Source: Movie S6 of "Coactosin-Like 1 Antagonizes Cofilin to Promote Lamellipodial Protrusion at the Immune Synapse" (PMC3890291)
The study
The authors ask what coactosin-like 1 (COTL1), a small protein of the ADF-homology family that binds actin filaments, does in the actin cytoskeleton of human T cells when the T cell receptor is engaged. They deplete it with short hairpin RNA in Jurkat T cells and film the living cells.

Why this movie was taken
It is the COTL1-depleted condition of a spreading assay; other movies show empty-vector cells and cells re-expressing COTL1. A Jurkat cell stably expressing GFP-actin and transfected with an mCherry-marked shCOTL1 plasmid is dropped onto a coverslip coated with anti-CD3 antibody, which triggers the T cell receptor. Confocal imaging at 37°C, starting at the coverglass plane, one time point every 20 s for about 33 min (100 frames). Four panels: top left GFP-actin (green); top right transmitted light (DIC); bottom left mCherry (red, marks the transfected cell); bottom right overlay. The panels carry no channel names or clock. Scale bar 10 µm.

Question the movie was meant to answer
How do the shape, contact area, cell edge and actin of a COTL1-depleted T cell behave over time on an anti-CD3 surface?

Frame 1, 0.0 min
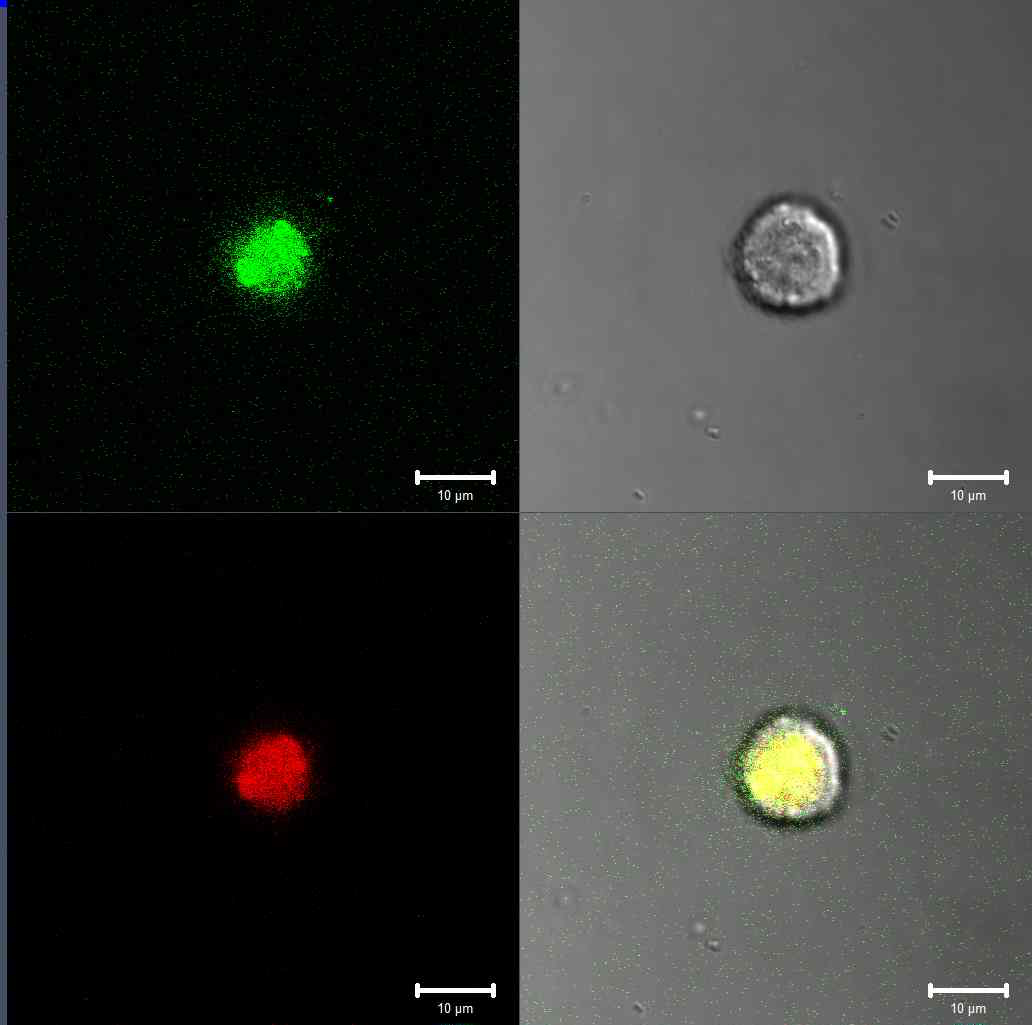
The system is a single Jurkat T cell meeting a surface that imitates an antigen-presenting cell. Immobilised anti-CD3 clusters the T cell receptor, and in T cells generally the resulting Lck–ZAP-70–LAT/SLP-76 signalling recruits Vav, Rac and WAVE2. Arp2/3 then nucleates branched actin at the periphery, which pushes out a lamellipodium and flattens the cell into a disc, while retrograde flow and cofilin-driven turnover recycle the filaments. COTL1 belongs to cofilin's family and binds F-actin, but is not known to sever it. It has been proposed to compete with cofilin for filaments, so losing it might destabilise a protruding edge. The experiment asks whether this cell can extend and hold that edge without it.

The cell has only just settled. It is still nearly spherical, about 13 µm across in transmitted light, with no thin skirt of lamella around it. GFP-actin at the coverglass plane fills a smaller patch about 9–10 µm wide, slightly lobed and without a peripheral ring, so the contact is probably young and the actin not yet reorganised. mCherry fills much the same area, confirming that the cell took up the shCOTL1 plasmid, though not how far COTL1 has fallen. Because soluble mCherry matches it, part of the GFP-actin signal may simply be cytoplasm near the glass, including unpolymerised actin.

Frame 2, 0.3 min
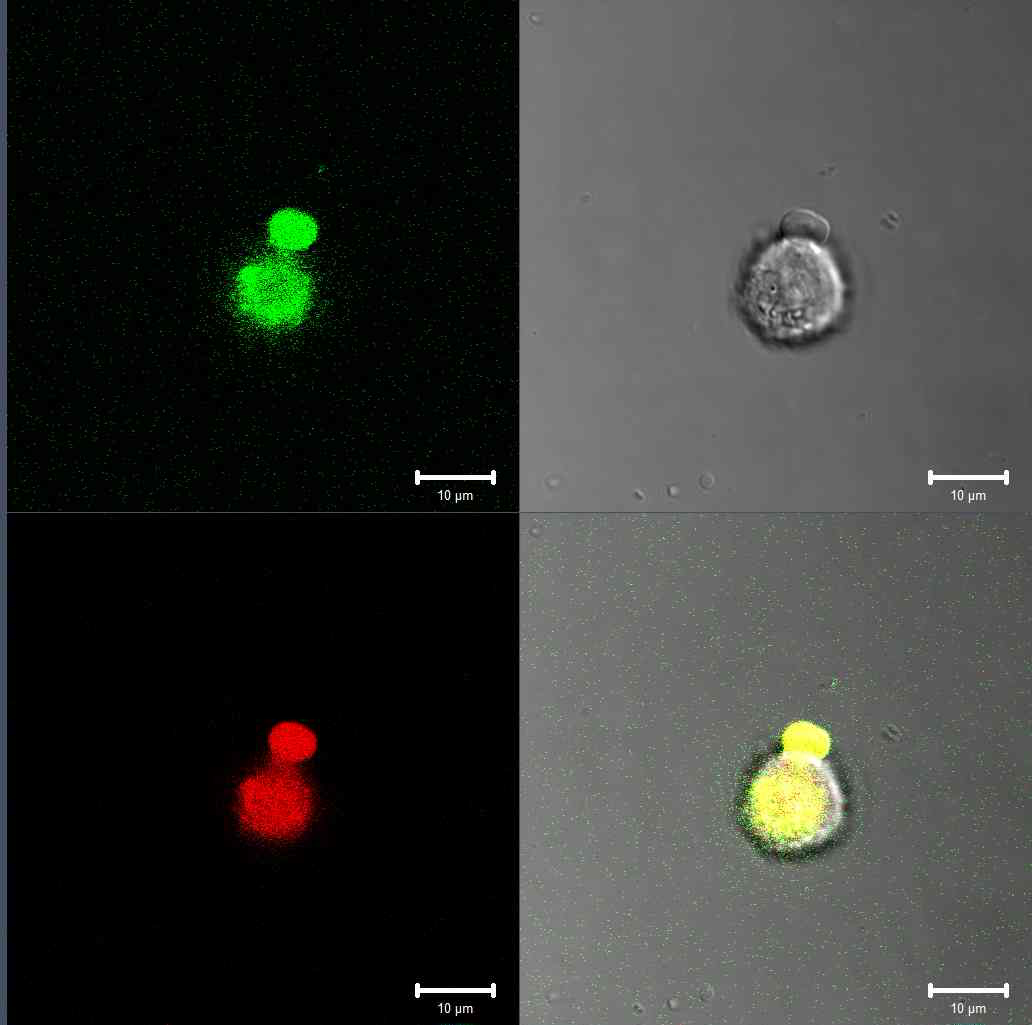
The cell has pushed out a large bleb rather than a lamellipodium. Within 20 s one side has ballooned into a smooth, organelle-poor dome about 6 µm wide, joined to the body by a narrower neck. GFP-actin and mCherry fill it evenly, with no actin-rich rim, so it probably holds mostly inflowing cytosol with soluble actin. Blebs in other cells form when myosin-driven pressure lifts membrane off a weak or torn cortex, and a new cortex assembles only afterwards. The bleb's brightness relative to the body need not mean actin enrichment, because mCherry is just as bright there; it probably lies in the focal plane and lacks a nucleus.

The body has meanwhile shifted about 4 µm away from the bleb, suggesting weak anchorage to the anti-CD3, and its near-glass patch has not widened. Losing COTL1 might weaken the cortex, but settling control T cells can also bleb, so one event cannot show that.

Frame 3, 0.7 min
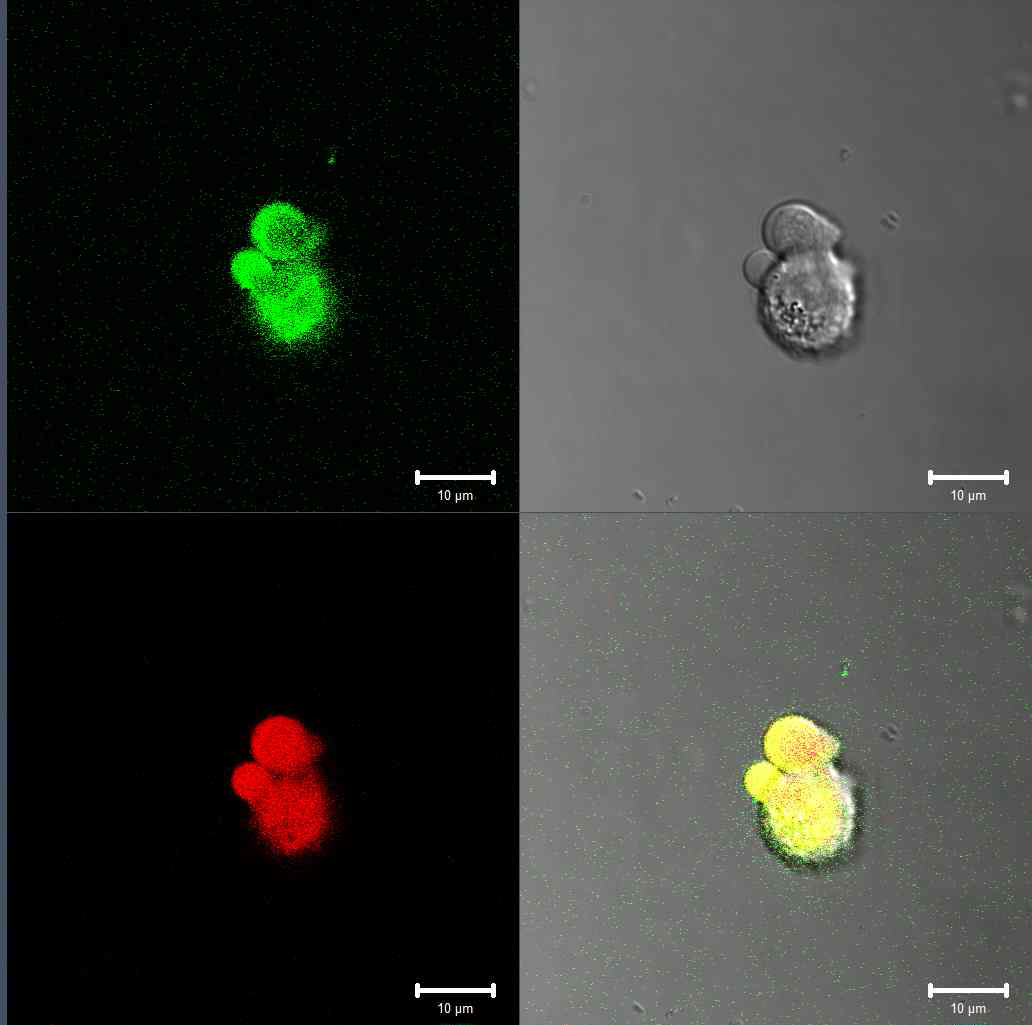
The cell keeps blebbing instead of spreading. The first bleb has widened from about 6 to 10 µm, and a second, about 5 µm wide, now bulges beside it where a small bright lobe was already visible at 0.3 min. Both are smooth and free of large organelles, while the coarse granules stay in the body. Pressure therefore probably still exceeds what the cortex and its membrane links can hold on this side.

The two blebs differ in content. The new one is evenly filled with GFP-actin and mCherry. In the older one GFP-actin falls to about half to two-thirds of its level relative to mCherry in the interior, while its margin has the same ratio as the fresh bleb. So the margin is not enriched in actin, and no rebuilt cortex can be claimed. A lobe of the nucleus pushing into the bleb, which small mCherry enters more easily than GFP-actin, is a likelier reason for the dim interior; the fine granular texture there in transmitted light fits this, though saturation limits the comparison.

The body has slipped another 3 µm or so away from the blebs, so anchorage still looks weak, and no lamellipodium or peripheral actin ring has formed.

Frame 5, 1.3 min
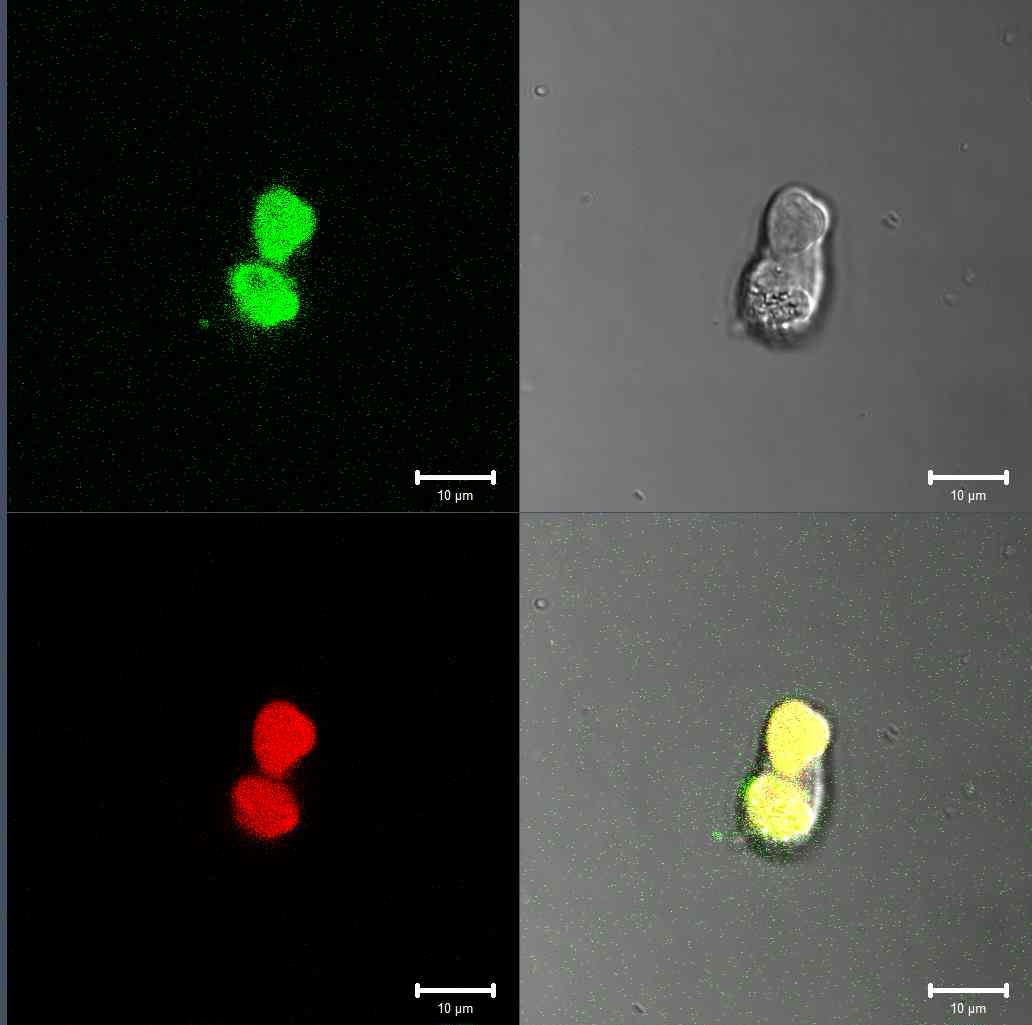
The cell is turning its blebs into a two-lobed shape, still without spreading. By 1.0 min the first bleb has broadened its link to the body and the second has grown slightly, to about 6 µm. By 1.3 min the second is no longer separate: the organelle-rich part has moved about 3–4 µm toward it. Either a new cortex pulled that bleb in, or cytoplasm flowed into it as the body shifted. A faint GFP-actin fringe beyond mCherry on that side fits a rebuilt cortex, but is weak evidence. A small smooth bulge is already rising on the other flank of the organelle-rich part.

The older bleb persists as a pear-shaped lobe without coarse organelles. Transmitted light shows a round, finely granular disc about 7 µm across almost filling it, probably part of the nucleus squeezed in, although the outline of the bleb's own underside could look similar. GFP-actin is now even there, perhaps because the optical section passes below the nucleus. The two lobes are still joined along one flank in transmitted light, so the fluorescence gap is probably cytoplasm lifted off the glass, not separation.

The cell remains about 20 µm long, while its body is narrower. It is redistributing volume, with no lamellipodium or peripheral actin ring.

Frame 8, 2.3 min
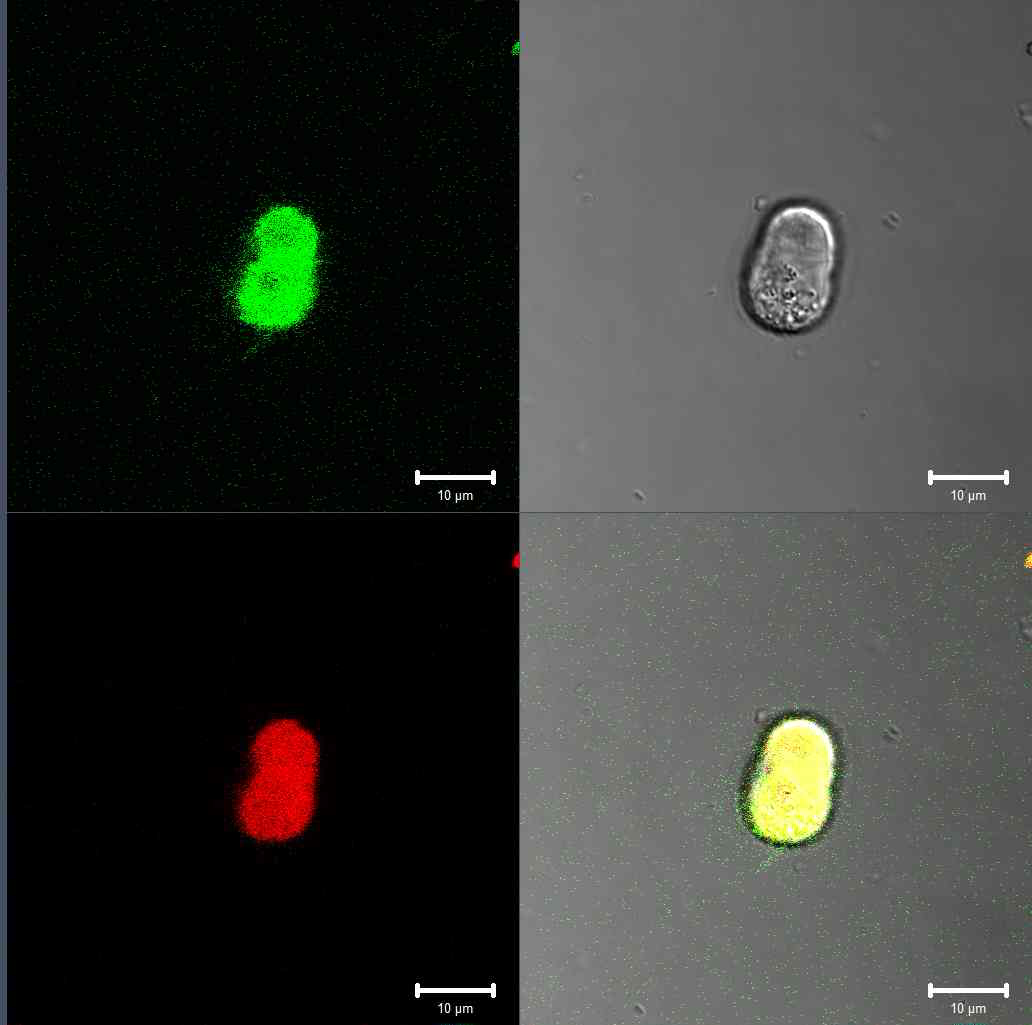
The cell is reabsorbing its blebs into one compact body, still without spreading. At 1.7 min the organelle-rich end put out another smooth, evenly filled bulge, leaving a cleft between it and the older lobe. By 2.0 min GFP-actin and mCherry bridged that cleft along one flank, and by 2.3 min the cell is a pill about 17 µm long, down from 20–21. The bridging supports my view that the earlier gap was cytoplasm out of the focal plane. Myosin-driven contraction of a rebuilt cortex probably draws the lobes together, although pressure equalising through the widened neck could also do it.

Organelles remain at one end. A spot beside them is dim in GFP-actin while mCherry persists, so it is not simply volume excluded by organelles; it is more likely part of the nucleus, which small mCherry enters more readily than GFP-actin. A faint GFP-actin strand of a few micrometres trails from that end without clear mCherry, perhaps a retraction fibre, but it appears in one frame only. The continuous near-glass patch may mean better seating, yet there is still no lamellipodium or peripheral actin ring.

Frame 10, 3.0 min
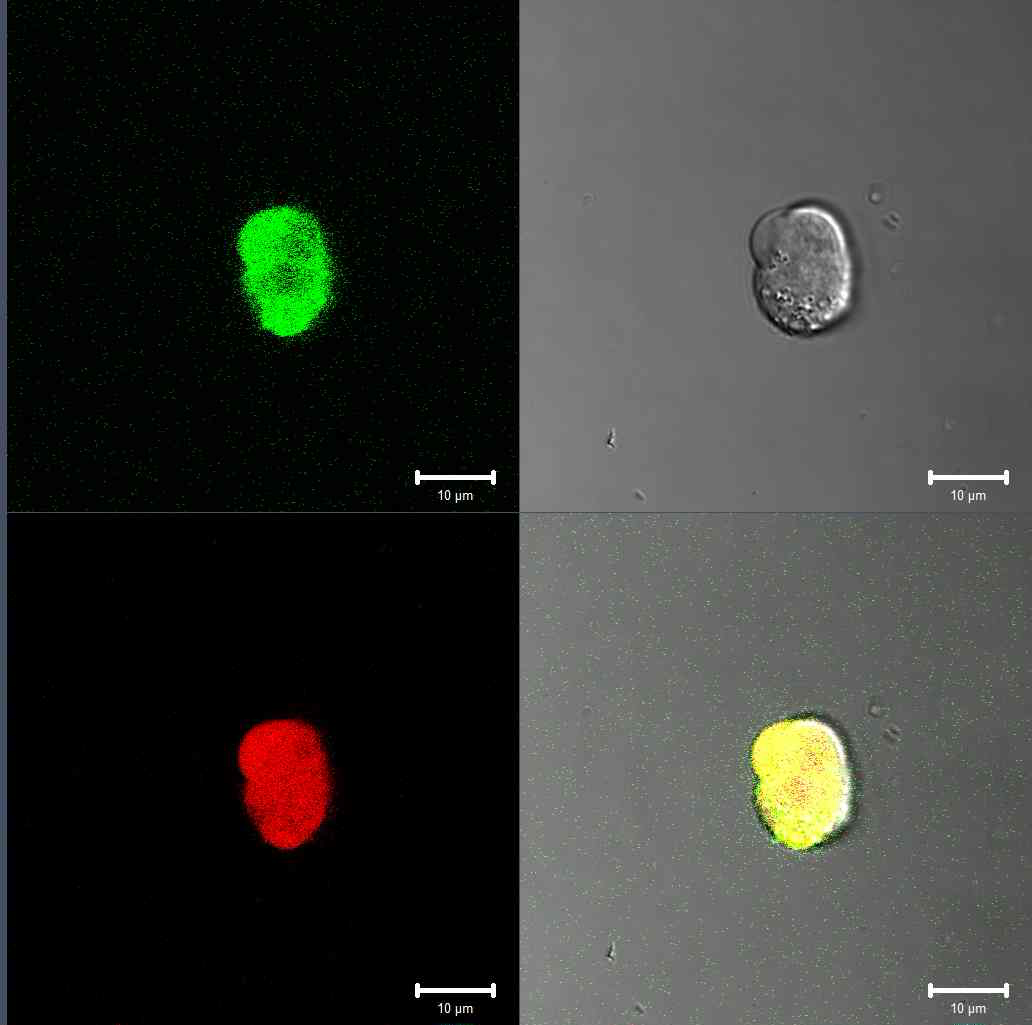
The cell briefly rounds its two lobes into one egg-shaped body, then blebs again. By 2.7 min the waist has filled in; by 3.0 min a smooth, organelle-free bulge about 7–8 µm broad has emerged on the flank of the organelle-poor end, above a sharp cleft. GFP-actin and mCherry both fill it without an actin-rich rim, so hydrostatic pressure at a locally weak cortex remains the likeliest driver.

The near-glass patch has widened from about 10 to 12 µm, partly by filling the waist and adding the bulge, so this is not spreading. The faint GFP-actin strand reappeared at 2.7 min, pointing in a different direction, then vanished. It is probably a mobile filopodium or microvillus rather than an anchored retraction fibre.

GFP-actin is now low in two zones, one mid-cell and one in the organelle-poor end, while mCherry fills both. Two parts of one nucleus meeting the optical section would explain this; early actin clearing from the contact is less likely, because the zones lie apart and no actin ring surrounds them.

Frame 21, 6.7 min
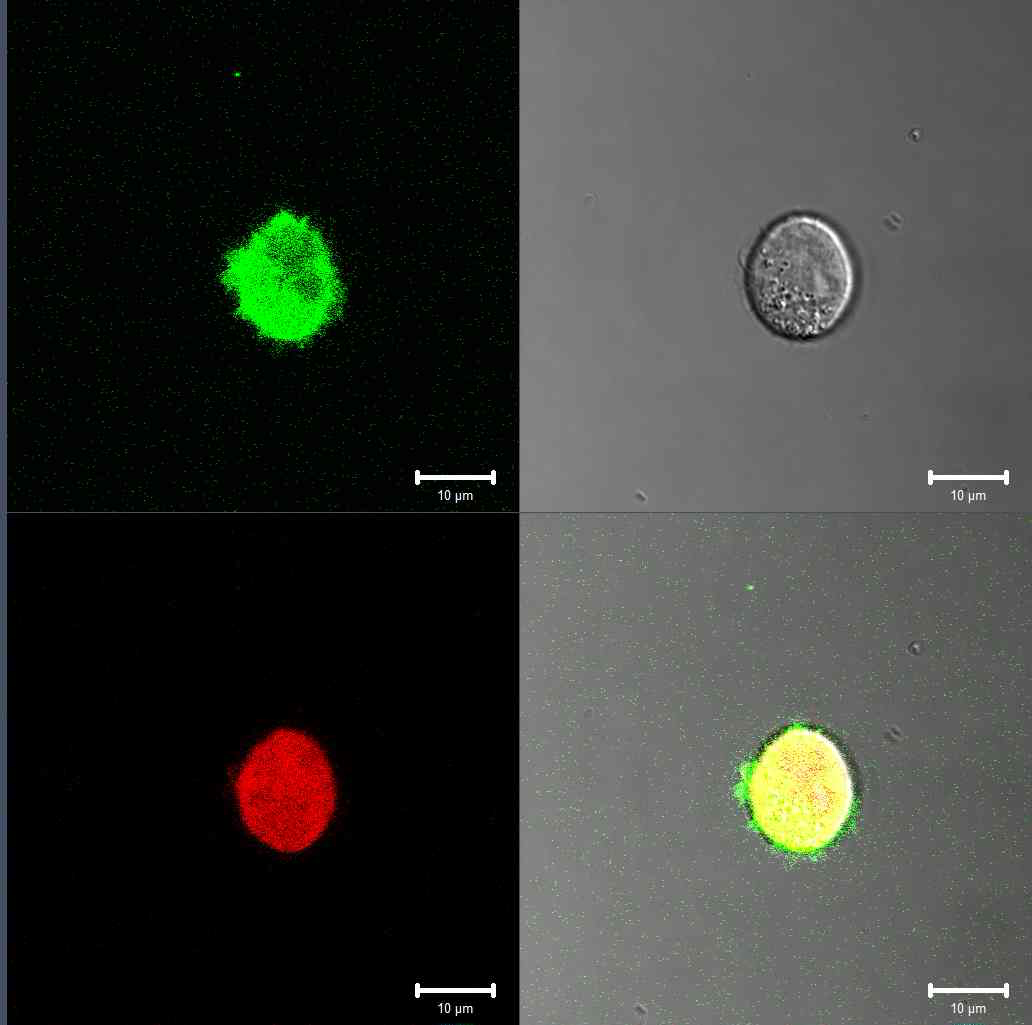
The cell switches from pressure-driven blebs toward actin-driven protrusion. By 3.7 min it has reabsorbed the flank bleb and put out short spikes at the organelle-rich end. At 4.7 min it briefly bulges at both ends, with mCherry filling the bulges, then rounds up by 5.3 min. By 6.7 min a ragged GFP-actin fringe surrounds much of the cell, reaching about 2 µm beyond mCherry on one flank, where transmitted light shows a faint thin membrane. GFP-actin without matching mCherry suggests thin, filament-rich protrusions, probably built by Arp2/3 or formins downstream of the T cell receptor, although display saturation may exaggerate the fringe.

The near-glass actin is now about 15 µm wide, against 12 µm at 3.0 min, but mCherry covers almost the same area as then, about 150 µm². Nearly all the gain is therefore the fringe, and the cell body has not flattened. The body has stopped slipping, so anchorage may be better. The edge is still patchy and spiky, not a continuous lamellipodium. The dim actin zones lie in the organelle-poor half and retain mCherry, favouring nucleus over central actin clearing.

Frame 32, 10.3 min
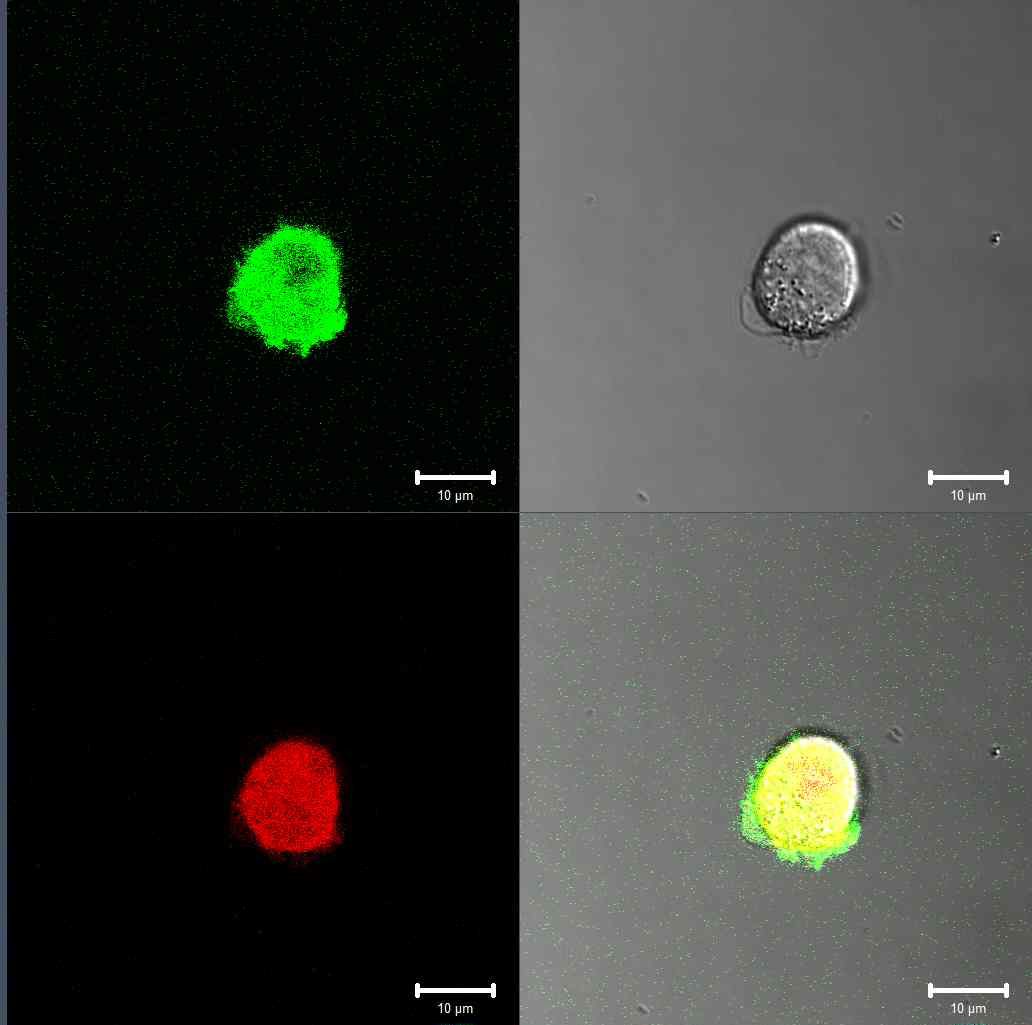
The cell now extends thin, actin-rich protrusions but cannot keep them, so any gain in contact is brief. From about 9 min they favour the organelle-rich end; before that short spikes, and a tuft at 8.7 min, also appear at the opposite pole. A spike and small sheet at 7.3 min broaden by 8.0 min, and a tongue about 4 µm long at 8.7 min is much reduced by 9.0 min. Two lobes at 9.7 min sharpen by 10.0 min into a broad footprint, one of them a loop with a bright GFP-actin rim and a dim interior; by 10.3 min they have given way to a more continuous skirt, 2–3 µm wide. The actin footprint rises from about 170 µm² at 6.7 min to 200 at 10.0 min, then falls back to 176 within 20 s.

GFP-actin is strong in these protrusions and mCherry very weak, even inside the loop, where a cytoplasm-filled bleb should be bright. They are therefore probably thin, Arp2/3-built lamellae, the loop being a sheet with a thick or curled edge.

The body is still rounded. An empty-vector cell filmed the same way is, at this age, a disc of nearly 500 µm² with a peripheral actin ring, so assembly here is possible but spreading is clearly poor. Edge stability or adhesion may be limiting, which fits COTL1 loss. The dim actin zone stays off-centre, again favouring nucleus.

